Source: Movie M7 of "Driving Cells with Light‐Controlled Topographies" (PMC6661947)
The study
The authors culture cells on arrays of azopolymer micropillars (4 µm square, 1.3 µm high) on glass. Polarized 532 nm laser light elongates the pillars parallel to the local polarization, so the surface texture can be changed in chosen regions with cells on board. They test how cells respond to such textures.

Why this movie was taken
It belongs to the time-lapse series on MDA-MB-231 human breast cancer cells. Cells adhered to undeformed pillars, which were then laser-deformed in hyperbolic, azimuthal or linear patterns; filming began about 24 h later. The pattern here appears to be azimuthal (concentric rings), but no label confirms it. Green: most likely the fluorescent-protein nuclear tag used for tracking. Red: pillar autofluorescence. Single panel; the printed clock runs from 0.00 to 70.84 h over 309 frames, about 14 min apart if evenly spaced. Scale bar 50 µm.

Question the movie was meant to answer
How do the cells move over time on the patterned surface, and does their movement bear any relation to the local pillar direction?

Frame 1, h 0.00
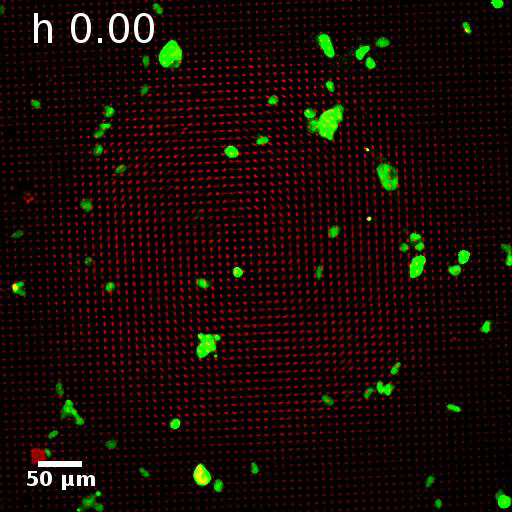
MDA-MB-231 cells are mesenchymal-like breast cancer cells that usually migrate as individuals. They crawl by pushing out actin-rich protrusions, anchoring them through integrin adhesions, and pulling the cell body and nucleus forward with actomyosin. In other work, elongated topography biases this cycle because adhesions and stress fibres mature more readily along the long axis of a feature, a response called contact guidance. Here each cell spans several pillars, so the test is whether laser-stretched pillars steer cells that were already attached when the texture changed.

The autofluorescent pillars run roughly side to side above and below the centre and upright on its flanks, which supports a concentric pattern nearly 400 µm across. Small, undeformed pillars surround it and serve as a built-in comparison.

The cells are sparse, some single and some in small groups, so most have room to move. Only the probable nuclear tag is visible, so cell edges and protrusions cannot be judged. Several nuclei on the flanks lie along the local pillars, but others are round or oblique, so guidance is not yet established. A few very large or lobed signals may be multinucleated or polyploid cells, or tight clusters. After about a day on this texture, the cells may already have responded, and direction of travel needs later frames.

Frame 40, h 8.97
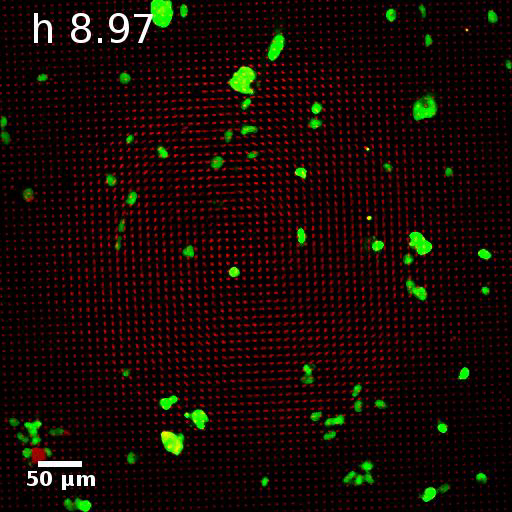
The cells are crawling actively but are not confined to the rings. Over nine hours many covered tens of micrometres, while pillars and fixed specks stayed put, so this is true migration and not drift. The giant lobed cell near the upper rim first moved outward, then travelled mostly along the side-to-side pillars, reshaping and backtracking as it met a bright neighbour and separated again. The lobed signal below the centre instead moved about 80 µm outward, across its local pillars. The large cell on the upper right flank rounded, turned inward, then left the pattern. Its coherent travel favours one giant, possibly multinucleated cell over a loose cluster.

Slim nuclei now lie along the left-flank pillars, as others briefly did on the lower right, consistent with weak guidance. Probably the pillars bias where adhesions and stress fibres form, but cells spanning several pillars can still step across the gaps. The compact round cell near the centre barely moved and may be poorly spread or dying.

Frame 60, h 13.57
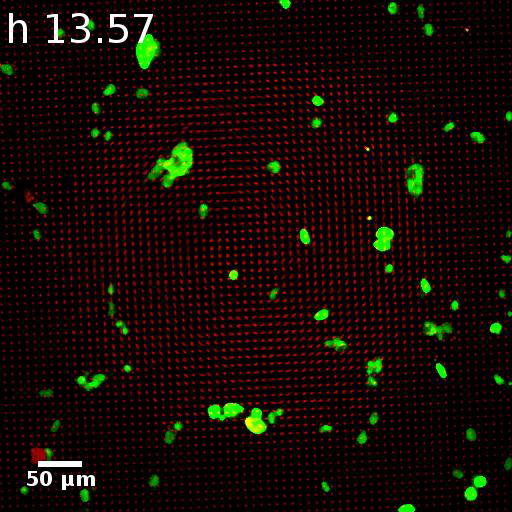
The cells are now giving better evidence for contact guidance, though the bias is loose and has no fixed direction. Near the centre, two bright cells crawled down the same inner right flank. One nucleus turned from upright to nearly side to side as it entered the lower arc, matching the pillars there; the other reversed and went back up, as expected if pillars set an axis without a forward end.

The large upper-right cell returned to the pattern, moved about 80 µm down the upright pillars and elongated along them. The giant lobed cell swept roughly 145 µm along the upper left arc in about 2 h, drifting inward, then stalled, reshaped and turned back. Its branching lobes make a cluster or multinucleated cell harder to tell apart than I suggested earlier.

Bright cells along the lower rim travelled together, fastest in the last 40 min. The lobed right-flank cell, however, finally crossed inward, so adhesions probably still form across gaps. The round central cell remains nearly stationary.

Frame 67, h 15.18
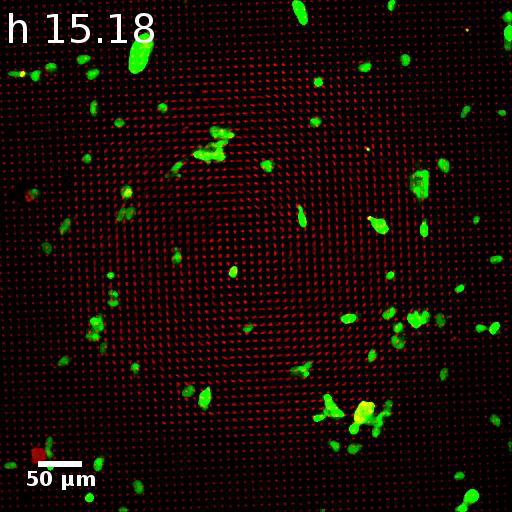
The cells keep following the rings in both directions, as expected if the pillars offer an axis without a preferred end. On the lower rim, the bright pair of cells crawled about 110–120 µm along the side-to-side pillars in 1.6 h, changing shape as they went. The leading cell then stalled and shifted outward. Farther in, a dim lobed cell travelled about 50 µm the opposite way along the arc, while a nearby trio moved up the lower right flank and loosened apart.

The giant lobed signal on the upper left stretched into a chain along the arc, then broke into separate bodies. This now favours linked cells over the single giant I first suggested, although tearing of a multinucleated cell remains possible. Probably some cells advanced along the pillars while the rear ones stayed anchored.

Guidance is still partial: the lobed right-flank cell lay obliquely across upright pillars, and the giant cell beyond the upper left rim elongated on undeformed pillars, so elongation alone does not prove guidance.

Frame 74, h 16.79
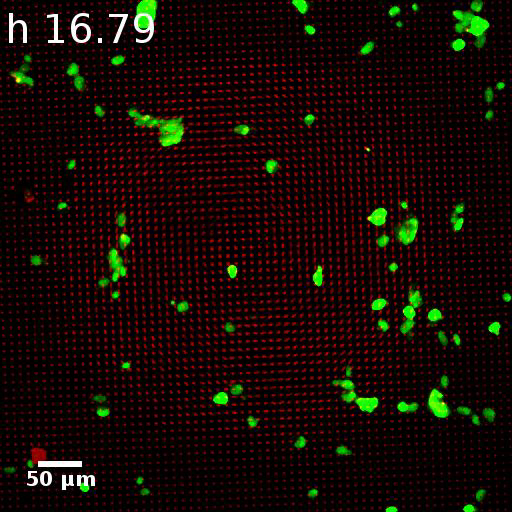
The cells on the flanks give the clearest guidance yet. On the left flank, some moved down and others up the upright pillars, by as much as about 75 µm, and gathered into a loose column. On the right, the large lobed cell moved about 50 µm down and slightly inward, while a neighbour descended nearly 100 µm. Travel both ways fits an axis without a forward end.

The main part of the upper-left signal gathered again into one mass, but its rear piece truly separated: marked by a bright speck that it carries, it crawled about 55 µm down the left flank and joined the column there. The mass stretched arms both ways, then shed another cell as it moved back along the arc. Independent travel of the fragments favours linked cells, although pieces torn or budded from a multinucleated giant would look the same.

On the lower right, the large bright body left the rings, and a chain of cells trailed obliquely across pillars. Probably contact and traction between neighbours can outweigh topography. Cells also clustered on undeformed pillars beyond the upper right, so grouping does not require the pattern.

One inner-right cell apparently shifted about 70 µm in 14 min, then stopped. That is unusually fast for crawling; sudden detachment is possible.

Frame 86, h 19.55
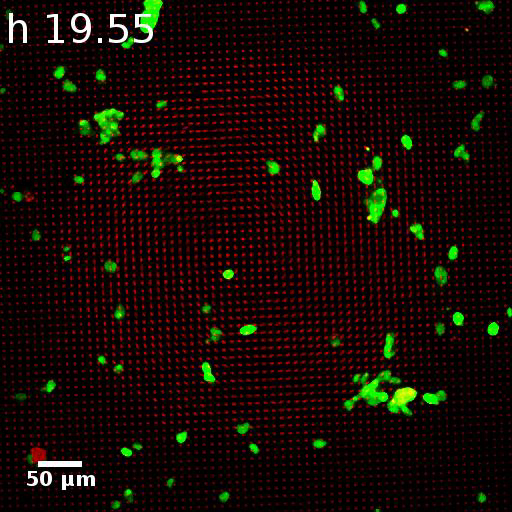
Two bright single cells now follow the rings clearly. One apparently leaves the right flank and crawls about 150 µm around the inner lower arc, fast, then slow, then fast again, and its nucleus turns side to side to match the pillars. Another travels about 95 µm up the inner right flank with its nucleus upright. The nucleus probably aligns because stress fibres along the pillars stretch and squeeze it.

The left-flank column breaks up. The fragment carrying the bright speck, which had come down from the upper-left mass, reverses and travels about 110 µm back around the ring onto the upper-left arc. It is a traceable example of one body using the same track both ways. Its group passes beside the mass, which meanwhile retreats about 70 µm outward and remains separate. Contact is therefore transient, as expected for cells with weak cell–cell adhesion.

On the lower right, the large bright body stretches, turns back inward and meets the branching group, whose arms do not match the pillars. The large right-flank cell drifts inward across pillars before realigning upright. Individual escapes of this kind occur both in groups and in single cells.

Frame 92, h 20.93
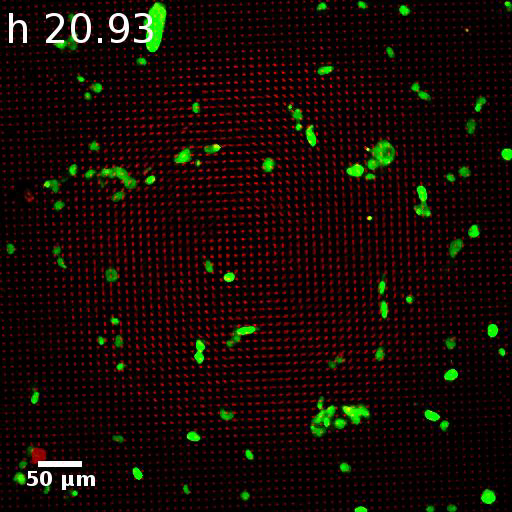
The lower-right group now moves with the pattern, so contact between neighbours does not abolish guidance. The large bright body merged with the branching cells, then the whole cluster slid about 55 µm along the slanted pillars toward the lower arc and began loosening into separate bodies. One cell left its upper edge and crawled the other way, up the flank behind two cells that climbed about 50 µm in single file, nuclei upright. Those two came from one long signal, so they may be closely packed neighbours; no mitotic rounding is visible to suggest division.

The inner-right bright cell climbed about 60 µm in 40 min and stopped near a neighbour, possibly through contact. The large right-flank cell also moved some 60 µm upward and rounded.

The upper-left mass moved down and inward and spread into a chain across its local pillars. The nearby group strung out along the arc, led by the speck-carrying cell, which advanced about 45 µm farther. Below the centre, a pair moved inward across pillars, so texture still biases rather than dictates movement.

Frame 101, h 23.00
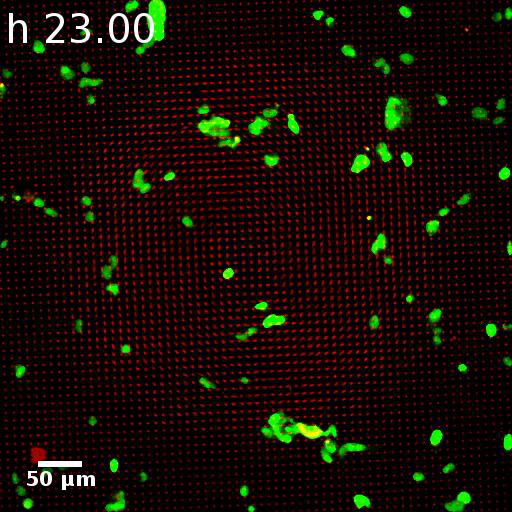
The cells now show guidance most clearly as groups, strengthening the view that contact does not abolish it. The upper-left mass, which had spread across its pillars, gathered up and travelled about 120 µm along the arc, shedding stragglers, while the group ahead moved the same way. Probably traction reinforced along the pillars sets a shared axis, and neighbours help choose the direction.

Two dim cells lying together on the lower right parted along the ring: one climbed the right flank roughly 125 µm, the other went about 100 µm along the lower arc. This is the neatest example yet of an axis without a forward end. The single-file pair above stalled and closed up for about an hour, then climbed fastest near the end, with the dim climber just behind.

The lower-right cluster first slipped outward, then moved along the rim and strung out side to side. The large right-flank cell instead crawled outward toward undeformed pillars, so escape remains possible.

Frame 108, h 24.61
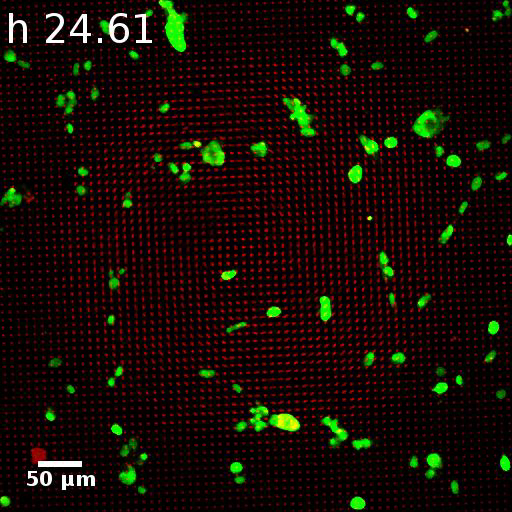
The cells on the right flank are reversing direction while keeping to the ring axis. In the single-file pair, the leader first crept about 20 µm ahead, then dropped about 55 µm back in one 14-min interval to rejoin its partner. Together they ended about 35 µm lower, then crept up about 15 µm. Their dim follower also descended and stayed low. So abrupt a return could be a front that lost its grip and recoiled, or a fast polarity switch. A brighter neighbour higher up went down about 20 µm, then up nearly 50 µm. Probably Rac- and Rho-driven polarity flips between opposite ends of an adhesion pattern fixed by the pillars.

Below the centre, a bright body parted into two cells that advanced about 60 µm along the inner arc and apparently rejoined, then swung upright where the pillars slant toward the flank.

Groups weaken my idea that neighbours share a direction: the upper-left mass turned inward across pillars, while the group ahead merged into a chain lying across them. The lower cluster split along the rim, its bright body compacting as it left; this looks like one large cell among smaller ones.

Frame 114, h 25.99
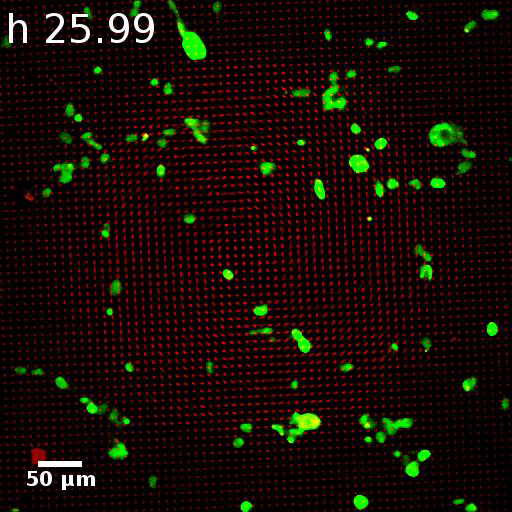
The right-flank cells resumed guided travel, again both ways. The single-file pair climbed about 90 µm up the upright pillars, while its dim follower rose slightly, then descended about 60 µm. The bright pair below the centre reversed and returned roughly 45 µm along the inner arc, its two cells parting and touching repeatedly. Probably weak cell–cell contacts form and break while pillar-aligned adhesions preserve the axis.

On the lower rim, the large bright body advanced about 25 µm. Small cells behind it stretched into a bent chain, partly across pillars, then gathered beneath it; the group ahead strung out and moved some 60 µm along the rim. The upper-left mass instead crept outward and loosened.

Beyond the upper rim, a giant cell moved inward with a rounded front and thin tail on undeformed pillars. If that tail is its own, the tag fills its cytoplasm too, so a large signal need not mean a giant or multiple nucleus. A lower-left string also formed off-pattern, so alignment into chains alone does not prove guidance.

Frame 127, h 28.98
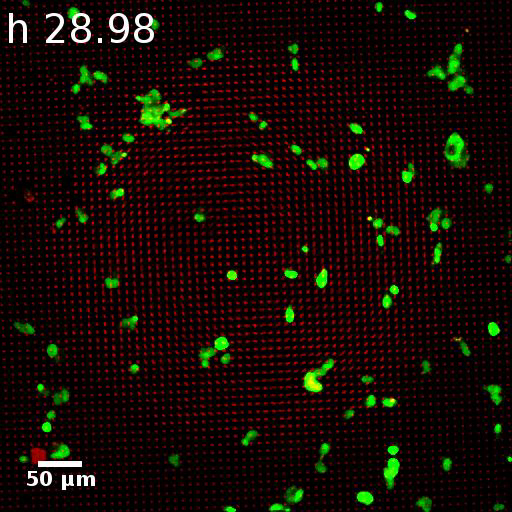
Bright single cells both follow and ignore the rings this time. One crawled about 100 µm down the inner right flank with its nucleus upright throughout: half the distance in the first half hour, then a pause of over an hour, then the rest. The bright pair below the centre parted instead, and bright cells there moved inward obliquely across pillars, met in a short column, then dispersed.

The large bright body on the lower rim stretched upright, crossed about 40 µm inward and broke from its smaller companions, supporting one large cell among them. It then turned side to side, moved about 35 µm along the arc and returned. Probably protrusions can bridge gaps, while adhesions maturing on the new pillars restore the axis.

The upper-left mass advanced briefly, retreated along the arc and gathered neighbours into a larger cluster outward. Beyond the rim, the tailed giant reversed and withdrew toward its shortening tail, supporting a single cell with tag in its cytoplasm.

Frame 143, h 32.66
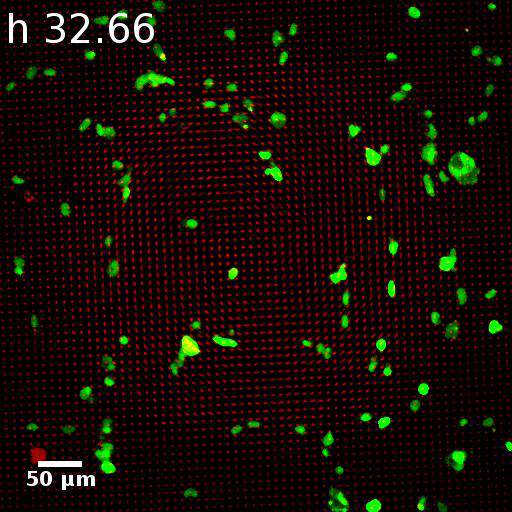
The large bright body on the lower rim makes another long guided journey. It first slipped about 25 µm inward, then crawled around the lower arc, ending about 145 µm from its start and some 45 µm nearer the centre. It was fastest midway, at roughly 50 µm in 40 min, and its shape changed repeatedly. It has now run up against a string of small cells that lay ahead of it on its outer side. The string hangs obliquely across the pillars, so traction along the ring can probably carry a cell whose contacts lie off-axis.

On the inner right flank, two dim cells descended about 90 µm in single file, in a fast, slow, then faster rhythm. Beside them, a bright cell crept down while a neighbour below turned back and climbed about 30 µm to meet it. They stayed in contact for roughly half an hour, then drew about 55 µm apart along the upright pillars. This is a collision and not a division, and its outcome fits contact repulsion channelled along one axis.

Bright cells nearer the centre drew into one long body, then climbed and curved inward along the upper arc. The upper-left cluster moved outward as small cells strung out along the arc. The round central cell stayed put.

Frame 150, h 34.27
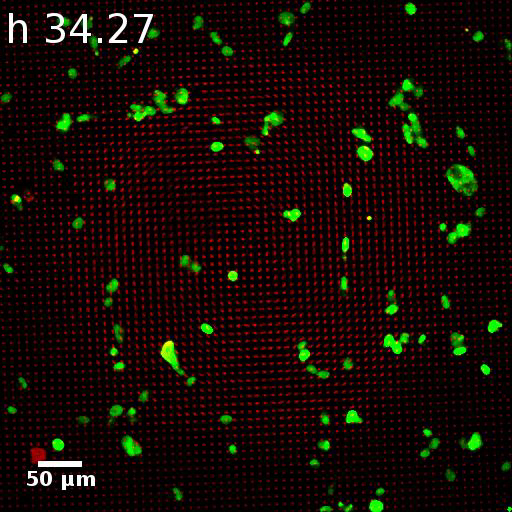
The right-flank cells now use the same texture as two-way tracks. On the inner flank, a bright lobed body straightens along the upright pillars, resolves into two nuclei, then separates. The leader ends about 95 µm higher, gaining roughly 35 µm in its first half hour after parting, while its partner pauses before following. A dim cell below slips down, then climbs too, leaving three upright nuclei in single file. On pillars just outside, a dim cell descends about 115 µm behind a brighter one, fastest midway, and slows on reaching cells lower down. Probably local polarity and contact set each cell's direction, while pillar-aligned adhesions set the axis.

The large bright body near the lower arc drifts inward and pulls clear of the string of small cells, which is left behind as separate dim bodies. It then turns back outward by about 20 µm and reaches them again, tapering along the slanted pillars. The string is therefore made of other cells, although part of the new tapered end may be its own cytoplasm.

Guidance remains leaky: a bright cell inside the upper arc turns inward and crosses pillars obliquely.

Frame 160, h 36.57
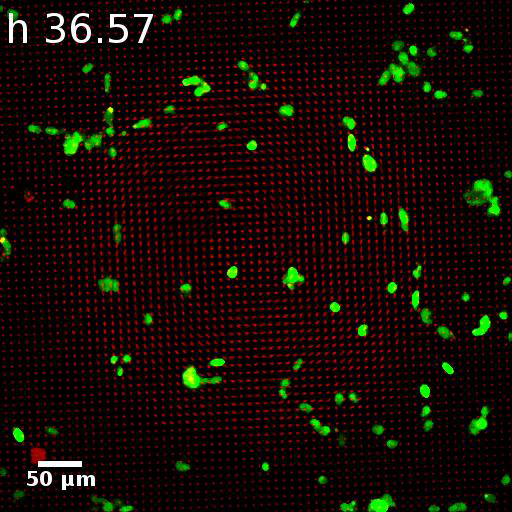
The right-flank cells make another sustained guided climb. A bright cell rises about 100 µm up the upright pillars: quickly at first, then a brief halt, a slow crawl, and another fast stretch in the last half hour. A dim trailing signal stays with it until late. Below it, the lower-right cluster first slides about 30 µm outward, then lengthens upward along the flank, while its lower members slant across the pillars. Probably adhesions maturing along the pillars stabilise movement only after cells settle on that axis.

On the inner flank, two single-file cells close up, stay together for about half an hour, then apparently part, one going up and the other about 30 µm down, consistent with contact resetting polarity but not axis. A bright body nearer the centre waits about an hour, then descends roughly 60 µm.

The large lower-arc body reverses along the ring, advancing about 40 µm toward its tapered end, which now lies side to side along the pillars. That end therefore leads; it may be the cell's own extension or a neighbour in contact. Upper-left cells still form strings partly across pillars.

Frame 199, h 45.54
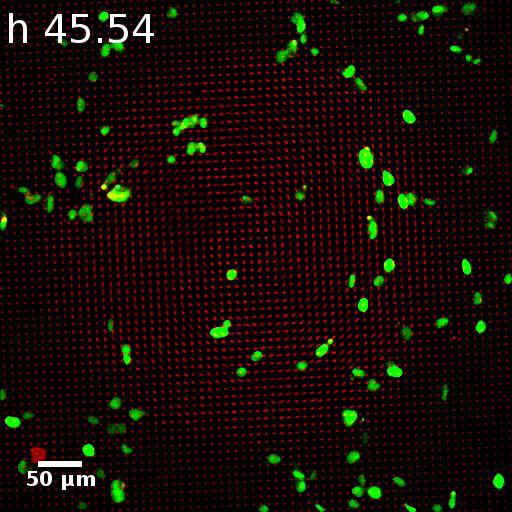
The large lower-arc cell makes by far the fastest guided journey yet. It first stretches up the left flank and slides back. After h 44.2 it apparently sweeps about 210 µm up that flank and onto the upper-left arc in only 1.4 h, starting with a jump of nearly 80 µm in 14 min. Its signal lies broad across the upright pillars as it goes, so a cell can travel along the ring without being drawn out along it. Probably a wide leading edge pulls forward while pillar-aligned adhesions hold its course.

The right-flank cells keep using the pillars as an axis. On the inner flank one bright cell apparently descends about 110 µm, slowly until about h 39.6 and then faster, its nucleus turning from upright to slanted as it enters the lower arc. Five cells gather farther up, then loosen while most drift about 40 µm down. A body from near the centre moves outward, then crawls about 90 µm along the inner lower arc.

Guidance remains leaky: an upright column extends across the lower-right pillars and past the rim, then breaks up.

Outside the right flank, a giant cell rounds to about 35 µm, then fades to a mottled remnant while neighbours stay bright. It is probably dying and losing its tag, although lifting out of focus is possible.

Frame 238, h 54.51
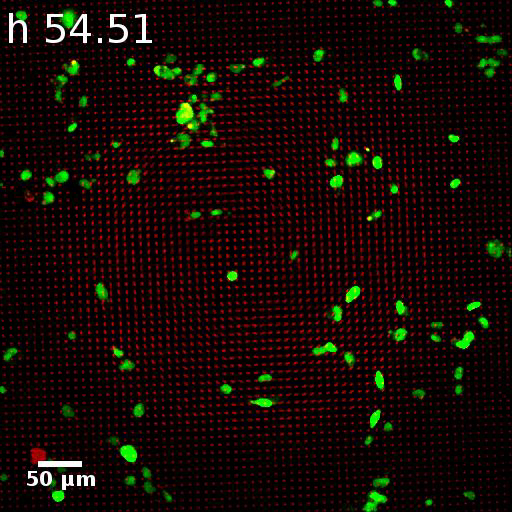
The right-flank cells still use the rings as tracks, and their nuclei re-align as the pillar direction changes. After h 51.5 a bright cell apparently descends about 60 µm with its nucleus upright, then slows over another 35 µm and slants where the pillars bend into the lower arc. Probably stress fibres turn as adhesions form on newly reached pillars. A lower-arc cell moves about 50 µm side to side, then nearly stalls but stays spindle-shaped along the pillars, so alignment outlasts fast movement.

The large bright body that swept around the left flank apparently carries on another 120 µm or so along the upper-left arc by h 51.5, with a slow stretch among small cells on the way, and then edges outward. Small cells travel back and gather around it, forming a cluster that does not follow the pillars.

On the lower right, several cells pack into an upright clump, then scatter outward within about 1.6 h, again suggesting weak cohesion.

The mottled giant outside the right flank brightens and later shifts about 25 µm, if it is the same cell; this weakens my suggestion that it was dying. The round central cell remains bright but stationary.

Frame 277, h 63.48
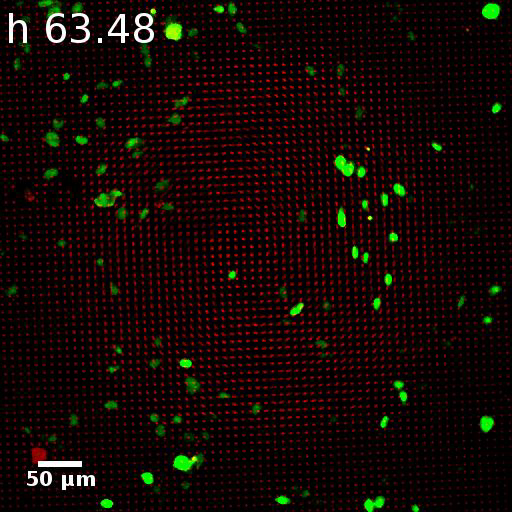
The right-flank cells gather and disperse again, this time spreading along the pillar axis. Around h 58.9 a handful lie close together near the lower right. By h 60.5 a slanted file of cells stretches into the inner lower arc, while upright nuclei occupy the flank higher up, apparently after the group divided both ways. A tight mid-flank clump then opens between h 62.1 and 63.5 from about 35 to nearly 120 µm long, most nuclei upright. Probably repulsion on contact drives cells apart, while pillar-aligned adhesions restrict where they go.

The upper-arc cluster breaks up as its large bright body moves about 90 µm outward onto undeformed pillars, so cohesion there was temporary too. Another large cell beyond the lower rim travels about 110 µm, then turns back: vigorous migration needs no texture.

The mottled giant outside the right flank is gone by h 56.1; it may have detached or left the field, so its fate is unresolved. The central cell still does not migrate.

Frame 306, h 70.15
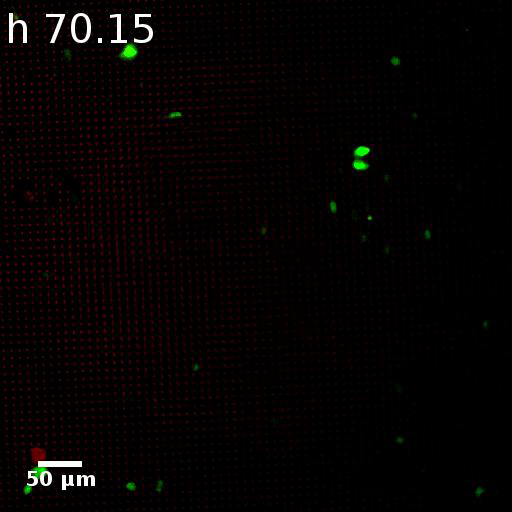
A bright cell apparently makes the longest guided journey yet, roughly 340 µm and almost half the ring. It starts obliquely on the slanted pillars of the inner lower right, climbs onto the right flank around h 65, and crosses the upper arc by h 69.9, in bursts of up to about 30 µm per 14 min. Its nucleus turns with the pillars all the way, from slanted through upright and oblique to side to side. Meanwhile the cell drifts some 80 µm outward across rings, and it has just begun to turn back. Probably new adhesions and stress fibres keep re-forming along each newly reached pillar. An upright neighbour on the same flank moves down as this cell climbs, so direction is again each cell's own.

Around h 66.7, upright nuclei on the flank line up in a curved file, then bunch and spread again by h 69.0. Two large nuclei above them barely travel but pivot to lie across the pillars, pressed together; probably mutual contact sets their shape.

The central cell's long stillness ends in contact: a neighbour reaches it at about h 65–66 and the two read as one body. A single slim body then crawls away, about 45 µm between h 66.7 and 68.3. If it is the central cell, that cell was alive; the other body fades from view. Pillars dim along with cells, so the final fading reflects imaging, not cell loss.

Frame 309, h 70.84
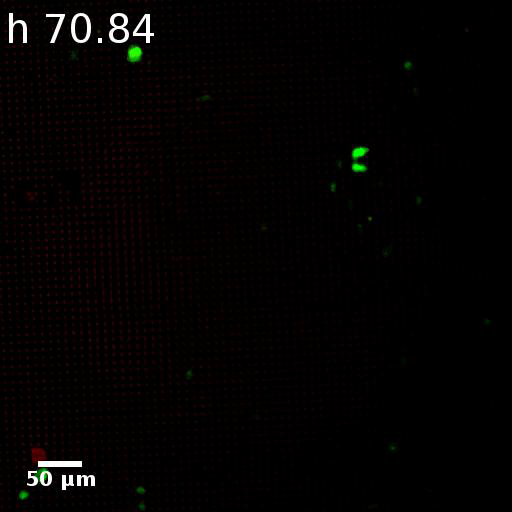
The cell on the upper arc, whose long guided trip led the last note, has reversed along the ring, so the pillars still set its axis but not its forward end. It retraces about 40 µm along the side-to-side pillars, more than half of it in the first 14 minutes, and stays on nearly the same ring, drifting outward by less than 10 µm. Its nucleus looks compact mid-reversal, then slim again, probably as traction re-forms along the pillars.

Two right-flank cells climb the upright pillars: the outer one about 40 µm, drifting slightly inward, and the inner one about 22 µm before stopping below a dim neighbour, possibly because of contact. The two large nuclei barely travel, still lie across the pillars and perhaps part slightly, so local cell–cell arrangement can override guidance.

Overall, this movie supports loose, two-way contact guidance, with frequent escapes across rings. Across the whole film, about 70% of moves lasting roughly an hour ran more along the rings than across them, against 53% on the undeformed pillars outside. Which of the two merged bodies was the central cell, and what became of the other, stays unresolved.

